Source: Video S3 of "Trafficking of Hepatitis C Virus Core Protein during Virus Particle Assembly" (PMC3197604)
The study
The authors put a small tetracysteine (TC) tag into the core (capsid) protein of hepatitis C virus, so that functional core can be labelled with a membrane-permeable biarsenical dye and filmed in live, virus-producing human hepatoma cells (Huh-7.5). They ask where core goes in the cell around the time virus particles are assembled.

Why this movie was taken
It is the drug-treated companion to a movie of untreated cells, and tests the role of microtubules. Huh-7.5 cells stably expressing RFP-tagged tubulin (red) were infected with the tagged virus Jc1/core(TC), treated with 50 µM nocodazole, a drug that disrupts microtubules, and labelled with FlAsH (green, marks TC-tagged core) 48 h after infection. How long the drug had been on when this filming began is not stated in the caption. Single panel, live spinning-disc confocal, 60× objective; 15 frames, one every 20 s, clock printed from 0 to about 4 min 40 s. Scale bar 17 µm.

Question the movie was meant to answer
How do the core-labelled structures behave over time in a cell treated with nocodazole, and how does the tubulin signal look?

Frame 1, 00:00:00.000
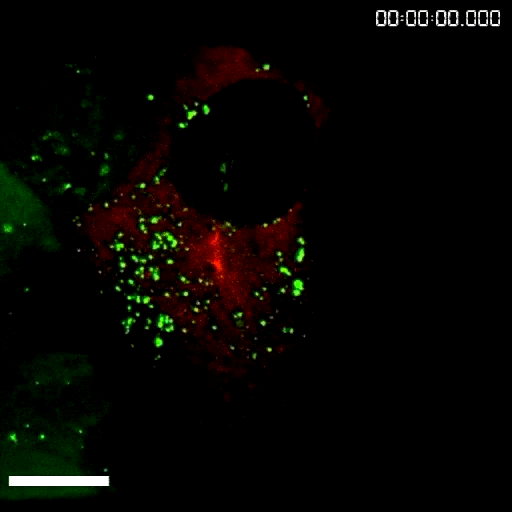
This Huh-7.5 hepatoma cell is making hepatitis C virus, and FlAsH marks the capsid protein, core. From other work, core is made at the ER, is loaded onto lipid droplets, and is then drawn back to ER sites where particles assemble and bud; small core puncta then travel along microtubules, through the secretory pathway. Nocodazole binds free tubulin dimers and blocks their polymerisation, so dynamic microtubules shrink away. The test is whether core structures still make long, directed runs without those tracks.

Tubulin already looks largely disassembled. RFP-tubulin forms a cytoplasmic haze, excluded from the large nucleus, with no resolvable filament array. One bright streak remains beside the nucleus, probably drug-resistant microtubules or tubulin around the centrosome, so depolymerisation may be incomplete.

Core sits in two broad forms: bright clusters, some ring-like, which probably coat lipid droplets, and many small separate puncta spread through the cytoplasm and along the nuclear edge. Many puncta also carry signal in the tubulin channel, which could be bleed-through or autofluorescence rather than bound tubulin. Neighbouring cells show FlAsH spots and diffuse staining, some of it perhaps nonspecific dye, but little RFP-tubulin. A single frame cannot show whether anything moves.

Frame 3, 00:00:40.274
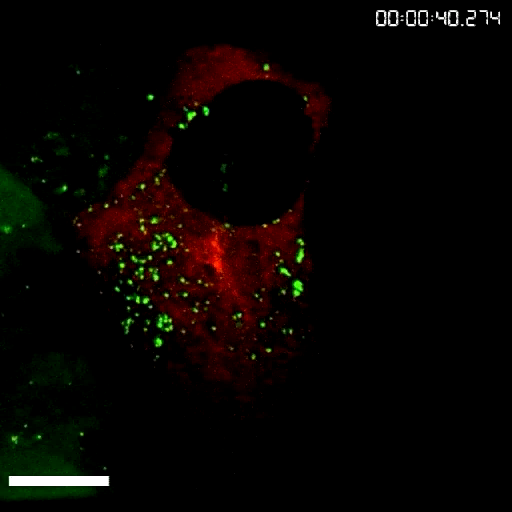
Core is mostly being held in place, with one clear exception. Over 40 s the ring-like clusters beside the nucleus and most small puncta keep their positions and arrangement, shifting by half a micrometre or less. One small punctum at the far nuclear edge instead slides past its brighter, stationary neighbour and along the nuclear border, about 1 µm in each 20 s interval and roughly 2 µm in all. In untreated cells moving core puncta averaged 0.13 µm/s in stop-and-go runs of about 2.5 µm [PMC3252379], so this one travels at under half that speed. It may use a surviving microtubule, or move on actin or with the membrane that carries it. The stillness of the rest fits loss of microtubule tracks, but large lipid-droplet-bound clusters may be slow anyway, and 20 s sampling can miss brief trips.

RFP-tubulin stays diffuse, and no filament array regrows. The juxtanuclear streak persists, so whatever tubulin it holds is not quickly lost. The haze looks brighter and reaches further around the nucleus, while FlAsH dims, including in neighbouring cells; focal drift plus bleaching is likelier than a burst of depolymerisation.

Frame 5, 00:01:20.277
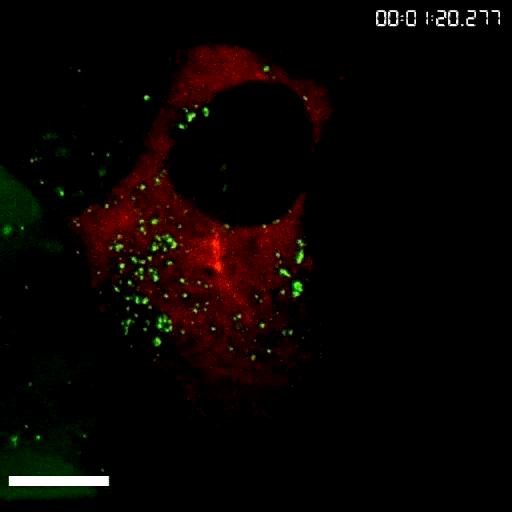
Core stays mostly tethered, yet the small punctum at the far nuclear edge keeps travelling in a stop-and-go fashion: it pauses for 20 s, then what is probably the same, now dimmer, spot lies about 1.4 µm further along the nuclear border. That makes roughly 3 µm since the start, at a mean of 0.04 µm/s, so directed-looking movement is rare in this cell but not abolished. The ring-like clusters keep even the spacing of their individual spots, and most small puncta stay within about half a micrometre of where they were. One spot just outside the tubulin-marked cytoplasm shifts by roughly 0.8 µm, near 0.02 µm/s. In other work, lipid droplets in nocodazole-treated cells moved at about 0.016 µm/s [PMC3815211], so this pace needs no track, though short trips between frames could still be missed.

Several small puncta sit in dark pockets that exclude RFP-tubulin, so they are probably attached to lipid droplets or vesicles, which would restrain their diffusion even without microtubules; image sharpening could exaggerate these pockets.

The juxtanuclear tubulin streak persists and looks straighter and crisper, while a tubulin-free vacuole beside it changes outline. Slight refocusing or local organelle movement explains this more easily than polymer regrowth, since no array spreads from the streak.

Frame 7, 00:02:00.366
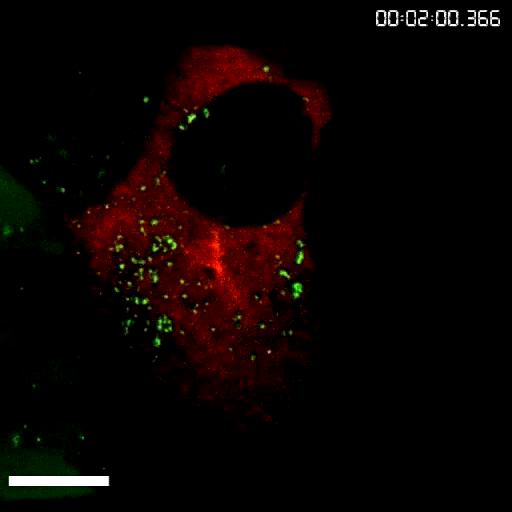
Core remains tethered through a third 40 s, and the one travelling punctum stops too: the faint spot at the far nuclear edge makes no further headway and ends about 0.7 µm back along the nuclear border. Its advance is therefore not sustained, as expected of brief saltatory transport or of a loosely tethered vesicle. The lipid-droplet-like rings keep their spot-by-spot arrangement, and nearly all other puncta in the tubulin-marked cytoplasm stay within a few tenths of a micrometre of their earlier positions. Confinement of the great majority for two minutes strengthens the case that core is held, though without the untreated cell this cannot be credited to the drug alone. The spot just outside this cell that had crept away comes back by about 0.5 µm, which suits jostling better than transport. Other dim spots fade, as FlAsH does generally, so bleaching or focal drift is likelier than core leaving.

The juxtanuclear tubulin streak now continues into a clearer, diffuse tail pointing away from the nucleus. A faint trace of this tail was already present, so it is probably a surviving bundle or thicker cytoplasm coming into focus rather than regrowth. No core punctum visibly travels along it. The cytoplasm's far margin also shows more patchy tubulin haze, which fits a small focal or edge shift.

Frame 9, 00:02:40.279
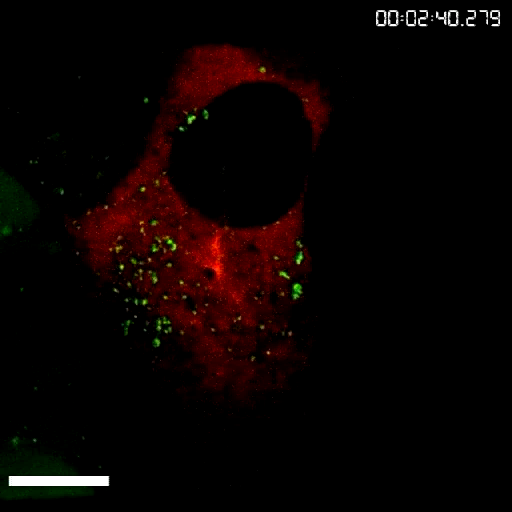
Core stays confined through a fourth 40 s, with its lipid-droplet-like clusters keeping their internal arrangement. The clusters, many puncta and the lower nuclear edge share a displacement of about 0.2 µm, so part of the remaining motion is the whole cell or stage drifting. The largest clear excursions, made by puncta near the far nuclear edge and a spot in a neighbouring cell, cover only about 0.6–0.8 µm and look more like local jostling than a renewed motor-driven run.

FlAsH keeps fading, probably through bleaching, and the signal of the same puncta in the tubulin channel falls with it, to about half its starting value. A punctum's tubulin-channel signal also follows its FlAsH brightness in much the same way inside and outside the tubulin haze. Bleed-through from FlAsH therefore explains it best, and the puncta give no evidence of bound tubulin.

The juxtanuclear tubulin streak persists, but its tail has broken into a faint patch while neighbouring tubulin-free pockets have sharpened. With no array spreading, this suits a slight focal shift better than microtubule regrowth, though loss of a weak bundle cannot be excluded.

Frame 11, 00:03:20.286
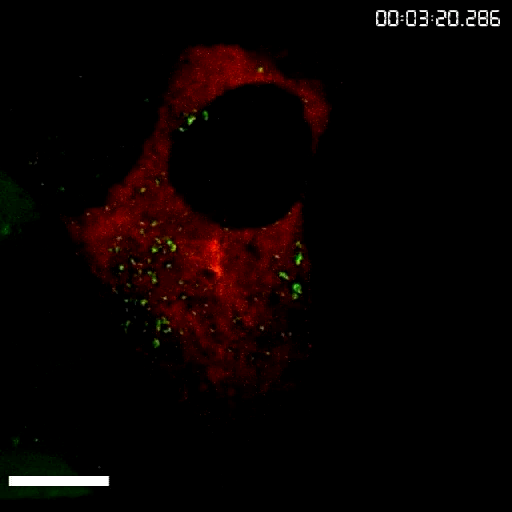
Core makes no new directed run in this interval. The ring-like clusters keep their internal arrangement, and most trackable puncta move about 0.5 µm or less. One cluster at the cell's side now shows a clearer hollow centre, which fits core coating a lipid droplet, though refocusing alone could reveal it. Persistent confinement is what loss of tracks predicts, but droplet attachment could also hold these clusters.

Little changes in the first 20 s. In the second, the tubulin haze becomes mottled with dark pockets, the vacuole beside the juxtanuclear streak flattens, and FlAsH spots just outside the cell and in its neighbours dim sharply. Such simultaneous changes across several cells suit a focal step, on top of bleaching, better than core release or tubulin remodelling.

The streak survives, dimming at its nuclear end, and its diffuse tail is visible again, so the earlier break-up of the tail was probably not loss of a bundle. No filament array grows from it, so tubulin remains largely unpolymerised.

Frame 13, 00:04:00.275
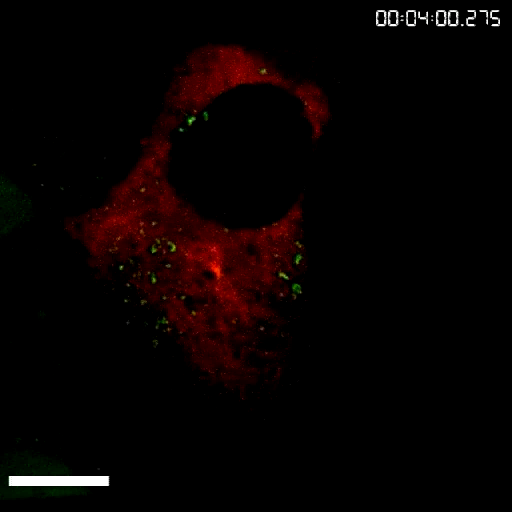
Core still stays in place through a sixth 40 s: the paired ring-like clusters, now clearer as crescents around dark centres, and those at the nuclear edge and the cell's side barely move. The punctum at the far nuclear edge shifts about 0.5 µm, too little for a sustained run.

The tubulin haze narrows along its lower flank, and many puncta there and toward the far tip dim or vanish, mostly within the first 20 s, as does a spot in a neighbouring cell. In other cells nocodazole can trigger Rho-driven contraction, but the flank's surviving clusters are not pulled inward. The optical section rising through a sloping cell edge, plus bleaching, is therefore likelier than retraction or core release.

The juxtanuclear streak weakens at its nuclear end but keeps a bright knot beside the vacuole, with a diffuse tail slanting away. Focus or slow loss of resistant polymer could explain this; no filament array regrows, and no punctum visibly follows the tail.

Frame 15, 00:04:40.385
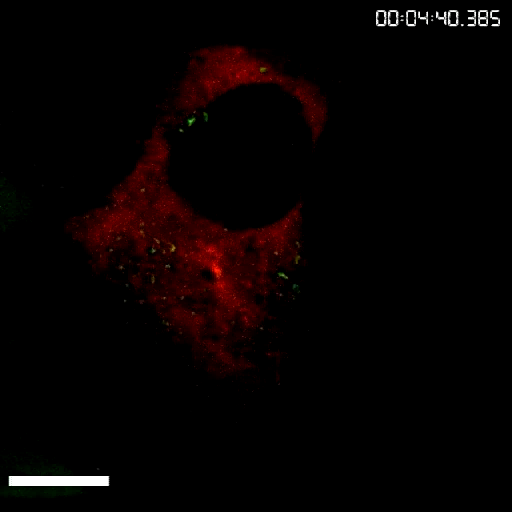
Core ends the movie largely as it began, held in place, with no new directed run in the last 40 s. The nuclear-edge clusters hold position, and the paired ring-like clusters beside the streak shift only about 0.1 µm; their outlines break into fragments because the fainter parts fade below visibility while the brighter crescents stay put. This persistent confinement fits loss of microtubule tracks, but droplet attachment, 20 s sampling and the missing untreated comparison keep it from proving the cause.

FlAsH fades at the cell's side and lower flank, where several puncta vanish, while the nuclear-edge cluster stays bright. Tubulin haze also retreats at the far tip and around that cluster without dragging it along. Such uneven loss suits a changing optical section plus bleaching better than core release, though slight edge retraction remains possible. The puncta's tubulin-channel signal has almost gone along with their FlAsH, again as bleed-through predicts.

The juxtanuclear streak does not recover at its nuclear end: roughly its last 2 µm stays as faint as it was at 4:00, while the knot beside the vacuole and the diffuse tail persist. The streak may be tilting out of the optical section, or resistant polymer may be slowly lost at that end; the movie cannot separate these. No filament array regrows.

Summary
Hepatitis C core is made at the ER, coats lipid droplets and returns to ER sites for particle assembly. From other work, small core puncta then travel along microtubules, at about 0.13 µm/s in runs of about 2.5 µm, and nocodazole leaves most of them static or moving randomly [PMC3252379]. Here RFP-tubulin is already a diffuse haze at 0:00, except for one juxtanuclear streak, so the movie shows a treated state rather than the drug taking effect. Core occupies ring-like clusters, probably on lipid droplets, and scattered puncta. From 0:00 to 4:40 nearly all of them stay put: after removing shared drift, a typical punctum moves about 0.1 µm per 20 s. The clear exception is a small punctum at the far nuclear edge, which travels about 2 µm along the nuclear border by 0:40 and probably 3 µm by 1:20, then stalls and partly reverses. The nuclear-edge cluster moves roughly 1.2 µm in total, but the nuclear border beside it moves similarly, so this is probably cell or stage drift. FlAsH fades throughout, and puncta along the flank disappear after 3:20, more likely through bleaching and focal change than core release. The streak loses about 2 µm at its nuclear end after 2:40 without recovering. No filament array regrows.

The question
In this treated cell, core-labelled structures stay nearly stationary, with local jostling and shared drift, and only one small punctum makes a slow, stop-and-go trip. Tubulin is mostly diffuse, with a persistent juxtanuclear streak and variable tail, so depolymerisation looks extensive but perhaps incomplete. The movie answers the descriptive question clearly for clusters and trackable puncta from 0:00 to 2:40, and partly afterwards, as FlAsH fades. The frames at 0:00, 0:40, 1:20 and 2:40 show it best; 3:20 and 4:40 confirm that the tubulin stays diffuse. In the paper's untreated companion movie an intact filament array surrounds a bright juxtanuclear focus, and 7–18% of core spots have no partner within 1 µm a minute later, against 2–8% here for intervals starting before 2:00. That agrees with reduced motility, but it compares single cells filmed at different rates, and droplet tethering and 20 s sampling remain, so microtubule loss is not proven to be what stops core.

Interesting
The juxtanuclear tubulin streak outlasts the filming, though its nuclear end fades. It could be stable, perhaps acetylated, microtubules or centrosome-associated tubulin (moderately sure it is real structure, unsure which); the untreated cell also has a bright focus near its core clusters. Acetyl-tubulin and pericentrin staining, or cold treatment plus nocodazole, would separate these. No core visibly uses it.

The travelling punctum at the nuclear edge averages about 0.04 µm/s over 80 s, slower than core in untreated cells but faster than lipid droplets in nocodazole, about 0.016 µm/s [PMC3815211]. It may ride a residual microtubule, actin or moving membrane (fairly sure of the movement to 0:40, less sure it is the same spot afterwards; low confidence on the cause). Faster imaging with a microtubule stain and an actin inhibitor would test this. The puncta's tubulin-channel signal, by contrast, fades along with FlAsH and is most likely bleed-through; infected cells without RFP would confirm it.

Two faint FlAsH spots lie within the nuclear outline at 0:00, weaken by 1:20 and are almost gone at 2:40. They could be core inside the nucleus, core in a nuclear-envelope fold, or nonspecific nuclear dye; their loss may be bleaching or focus (low confidence). Z-stacks with lamin and nucleolar markers, core antibody, and an untagged-virus control labelled with FlAsH would decide.

